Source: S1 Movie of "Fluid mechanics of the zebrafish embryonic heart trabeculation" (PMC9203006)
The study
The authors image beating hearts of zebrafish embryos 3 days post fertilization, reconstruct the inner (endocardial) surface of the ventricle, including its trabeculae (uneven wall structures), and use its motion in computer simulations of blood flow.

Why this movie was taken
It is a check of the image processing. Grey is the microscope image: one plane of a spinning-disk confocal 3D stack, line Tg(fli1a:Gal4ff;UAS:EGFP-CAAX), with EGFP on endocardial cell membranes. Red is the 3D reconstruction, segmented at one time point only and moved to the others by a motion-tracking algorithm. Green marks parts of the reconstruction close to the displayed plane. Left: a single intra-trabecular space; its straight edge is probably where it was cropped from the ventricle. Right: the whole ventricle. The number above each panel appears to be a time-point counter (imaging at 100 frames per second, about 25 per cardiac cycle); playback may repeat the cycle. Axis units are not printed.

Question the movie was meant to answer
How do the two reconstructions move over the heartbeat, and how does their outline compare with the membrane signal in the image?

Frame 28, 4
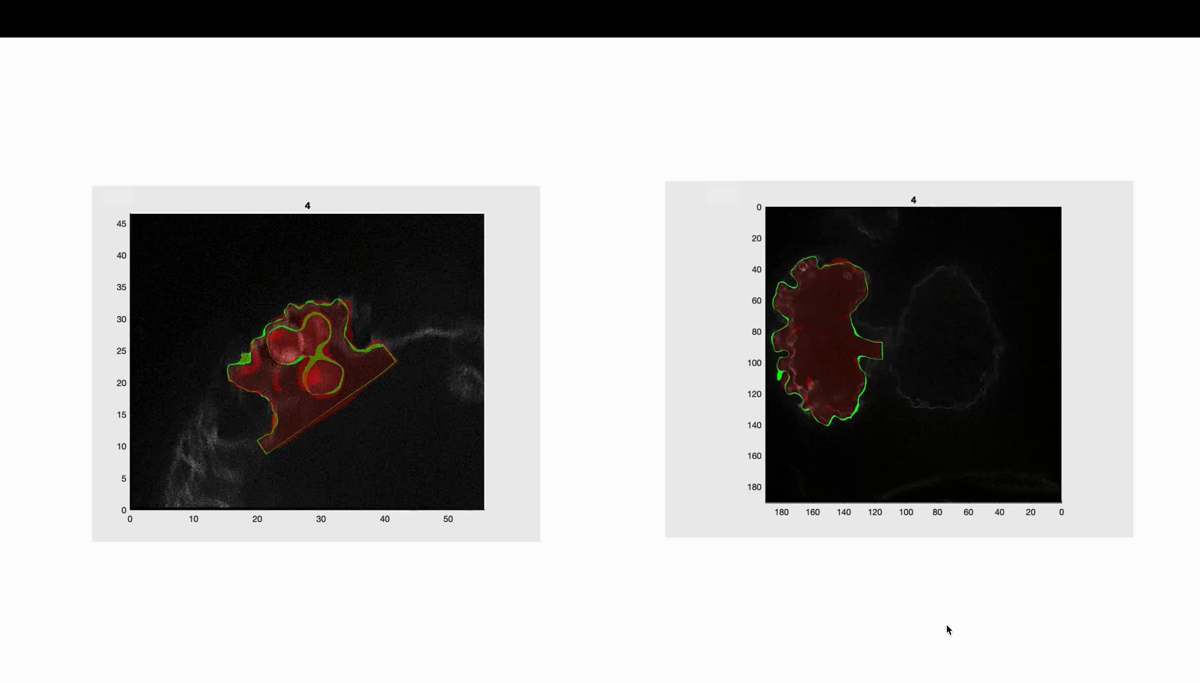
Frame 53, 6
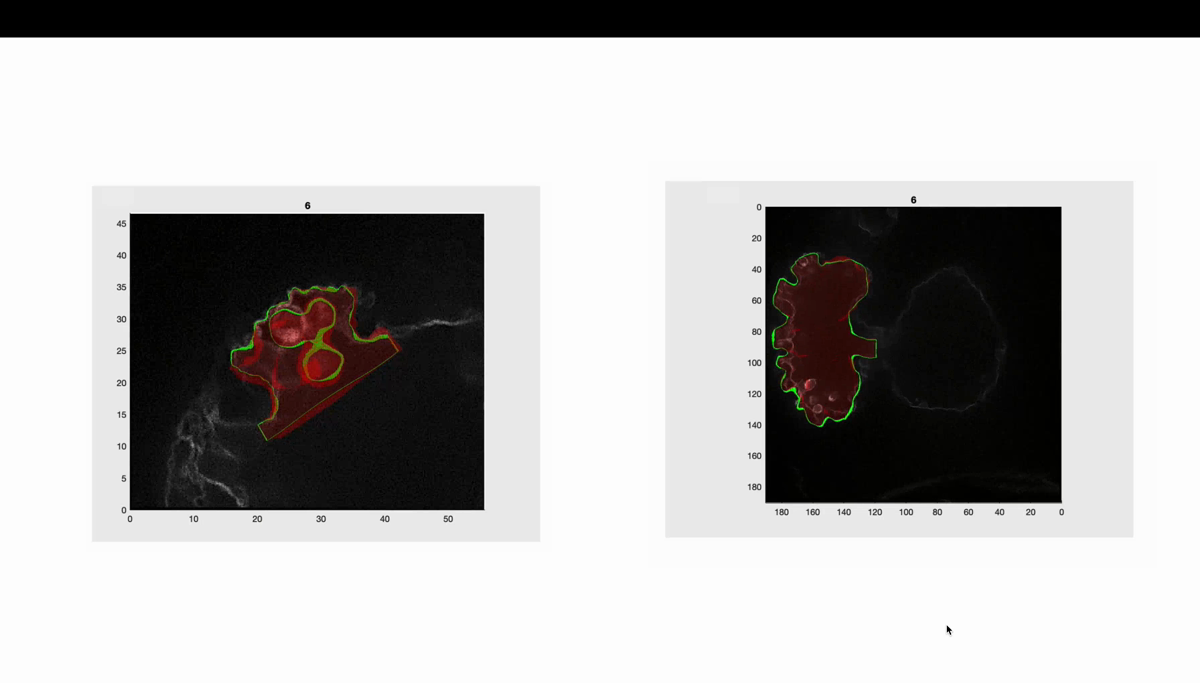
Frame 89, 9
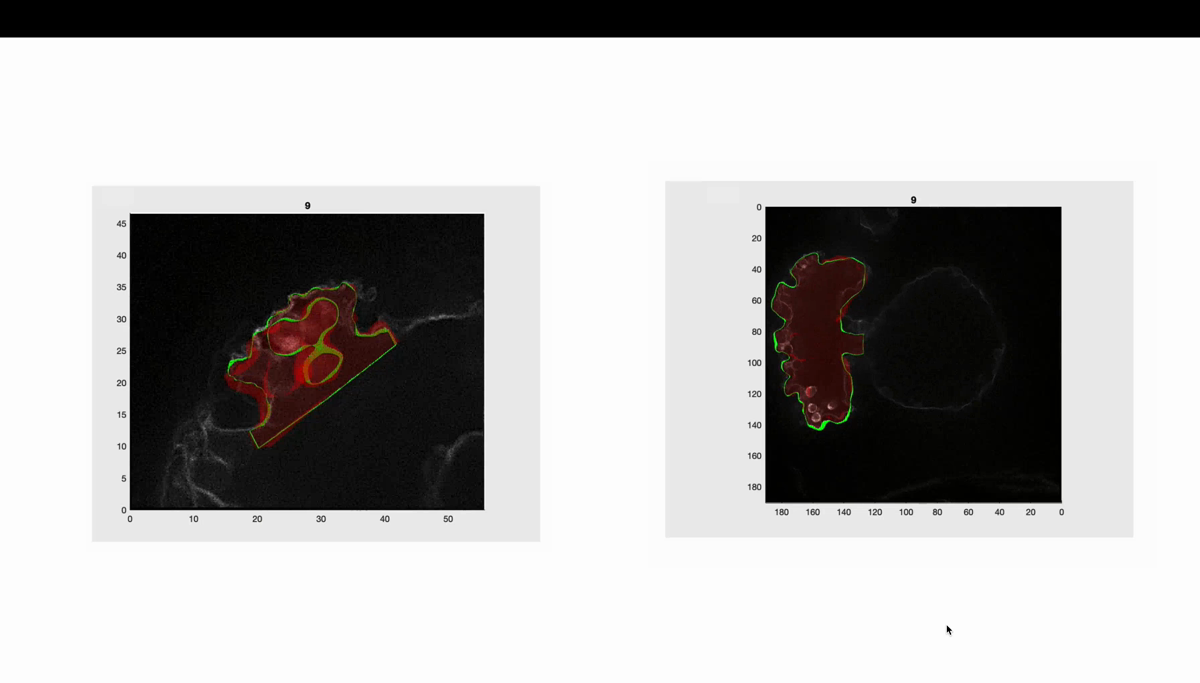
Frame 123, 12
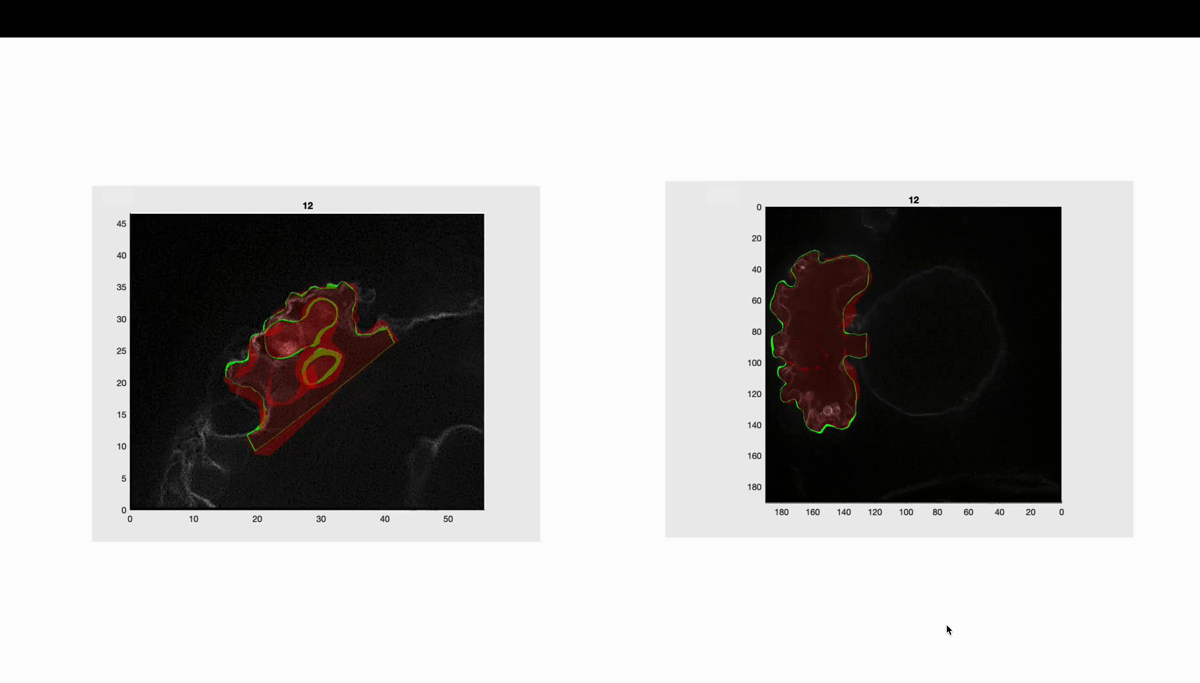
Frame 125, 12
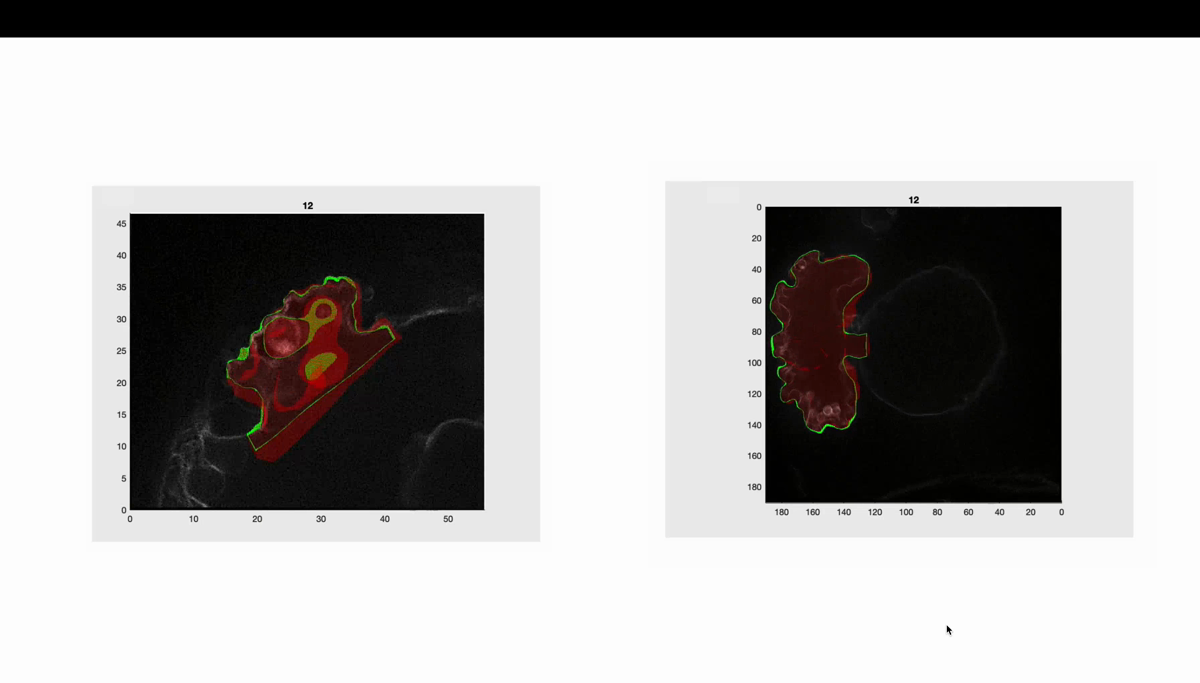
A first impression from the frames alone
The wall re-lengthens along its long axis while the atrial side of the ventricle is still moving in. Seen: from about time point 2 to 9 the waist narrows and the atrial-side wall draws in, yet the ventricular long axis grows by about 5%. From 4 to 9 the recess's cropped edge also lengthens by about 8% while its depth falls slightly. The same trend at two magnifications makes a contouring slip less likely, though both views share one plane. Inference: contraction may be staged, with the ends relaxing or being stretched while the atrial-side wall is still shortening. A recess at the end could then widen, and perhaps take in blood, during late ejection. Rotation through the plane could mimic this.

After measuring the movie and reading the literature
Embryonic heart chamber lengthens while still narrowing
Late in the emptying phase, the ventricle of one 3-day zebrafish heart gets about 4-5% longer from end to end while it is still getting narrower in the imaged view; whether this is mainly a change of shape or a local stretch of the wall is not settled.

Two tests that would settle the cause could not be run: 3D regional strain with recess volume, and a reporter of cardiomyocyte activity. One of the tests that was run, the S3 wall arc, speaks partly against my preferred reading.

Seen: in one heart (1 of 1 averaged cycle), the ventricle is shortest at time points 3-4, but its projected area is smallest at 9-10. From 3 to 9 its length rises about 4% while its mean width falls by about 14%. The overlay-free blue channel agrees, with more scatter: +8% from 3 to 8, but only +2% from 4 to 9. S3, also overlay-free and probably the same embryo, shows the length rise in 2 of 2 beats, 586 to 625 px and 583 to 618 px, the second beat incomplete. Narrowing in S3 was judged by eye only. No second animal was tested.

Untested: the cause. "The wall re-lengthens" is wider than the data. Pole-to-pole distance is a chord across a bent chamber. From 4 to 9 the outer arc changes by -2.8 to +0.4% in four smoothing settings, while the chord gains 4.4 to 4.5%. That points to straightening of the outer side. But in S3 the arc grows with the chord from 6 to 9, about 5% each, after falling earlier; from 3 to 9 its net change is only +0.2%. So straightening first and some stretch later is possible.

The recess is mixed too. Its cropped edge is an artificial cut. Of the raw spans measured from 4 to 9, tip to lobe grows 10%, notch to lower wall 5% with weak matching, notch to lobe does not change, and lobe to lower wall shortens 9%. Projected area grows 5%. This shows uneven deformation in the view, not filling.

Out-of-plane motion exists near the lower end, but the silhouette projects the whole model, and the authors report recess rotation of at most 0.07 rad.

"Late ejection" is uncertain. Undefined traces in Fig 1, if volumes, suggest a nearly flat ventricle over this interval and an earlier turn of the recess. The text passages read discuss neither. Figs 3, 5, 6 and the S1 Text figures were not opened.

I keep: longer while narrower, in one heart. Shape change around end-systole is most likely (about 50%), staged relaxation or stretch of the ends next (about 35%). Nearest outside work opened is medaka endocardial strain (PMC11346936); the timing in zebrafish is what remains as new, and it is ordinary in kind.

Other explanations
(1) Staged relaxation or passive stretch of the ends while the inlet side still moves in: about 35%, may coexist. FOR: S3 arc rise from 6 to 9; recess tip-to-lobe +10%; the undefined recess trace in Fig 1 bottoms near 0.1T, before the ventricle trace at about 0.27T. AGAINST: no net outer-arc gain from 4 to 9 in the main movie or from 3 to 9 in S3; other recess spans are flat or shorten; no calcium, voltage or force data; a shared embryo and phase for both panels is unproven. (2) Tilt or slide through the plane: about 12% as main cause. FOR: trapped cells enter the plane at the lower end from about 6; cropped edge angle varies a few degrees. AGAINST: the silhouette projects the 3D model and still lengthens; authors report recess rotation of at most 0.07 rad. Whole-ventricle tilt was not measured. (3) Tracking or temporal/spatial smoothing artefact: about 3%; raw signal shows the lengthening, but the cropped edge is an artificial cut. (4) Reversed playback: rejected for S3, where red cells pass from the shrinking atrium into the growing ventricle; for the main movie inferred from the same order of events.

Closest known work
Nearest opened: PMC9203006 (source, opened): same data; two-point strain and the undefined Fig 1 traces. Nearest outside it: PMC11346936 (opened, passages): medaka endocardial wall strain through the cycle, from the three highest wall points; same kind of measurement, different species, no length-before-width timing in the passages read. PMC10283270 (opened, passages): 3D cell displacement by region in zebrafish at 3 and 7 dpf; no such timing in the passages read. PMC5679653 (opened, only one reference-list passage returned): not informative. PMC6322720 and PMC3751826 (abstract openings only): human long-axis motion with isovolumic relaxation; 2D zebrafish endocardial wall motion. LEFT AS NEW: in one zebrafish heart, long-axis length turns upward about 60 ms before projected area reaches its minimum. The search was limited, so absence in print is not established.

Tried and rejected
S3 threshold segmentation failed; rays from the chamber centre replaced it, but they are cut at both ends, so the S3 arc is rough and no S3 width was obtained. Hull-edge and line fits of the cropped edge failed at several time points; only plausible values are used. Fig 1 could not be digitised from disk, so its trace was read by eye. Reversed playback was considered because of the Fig 1 image order and rejected with S3. The notch landmark sat at its search limit from 7 to 12 and matched weakly; it gets little weight. My first version gave the shape reading 60%; S3 arc values between 6 and 9 lowered it.

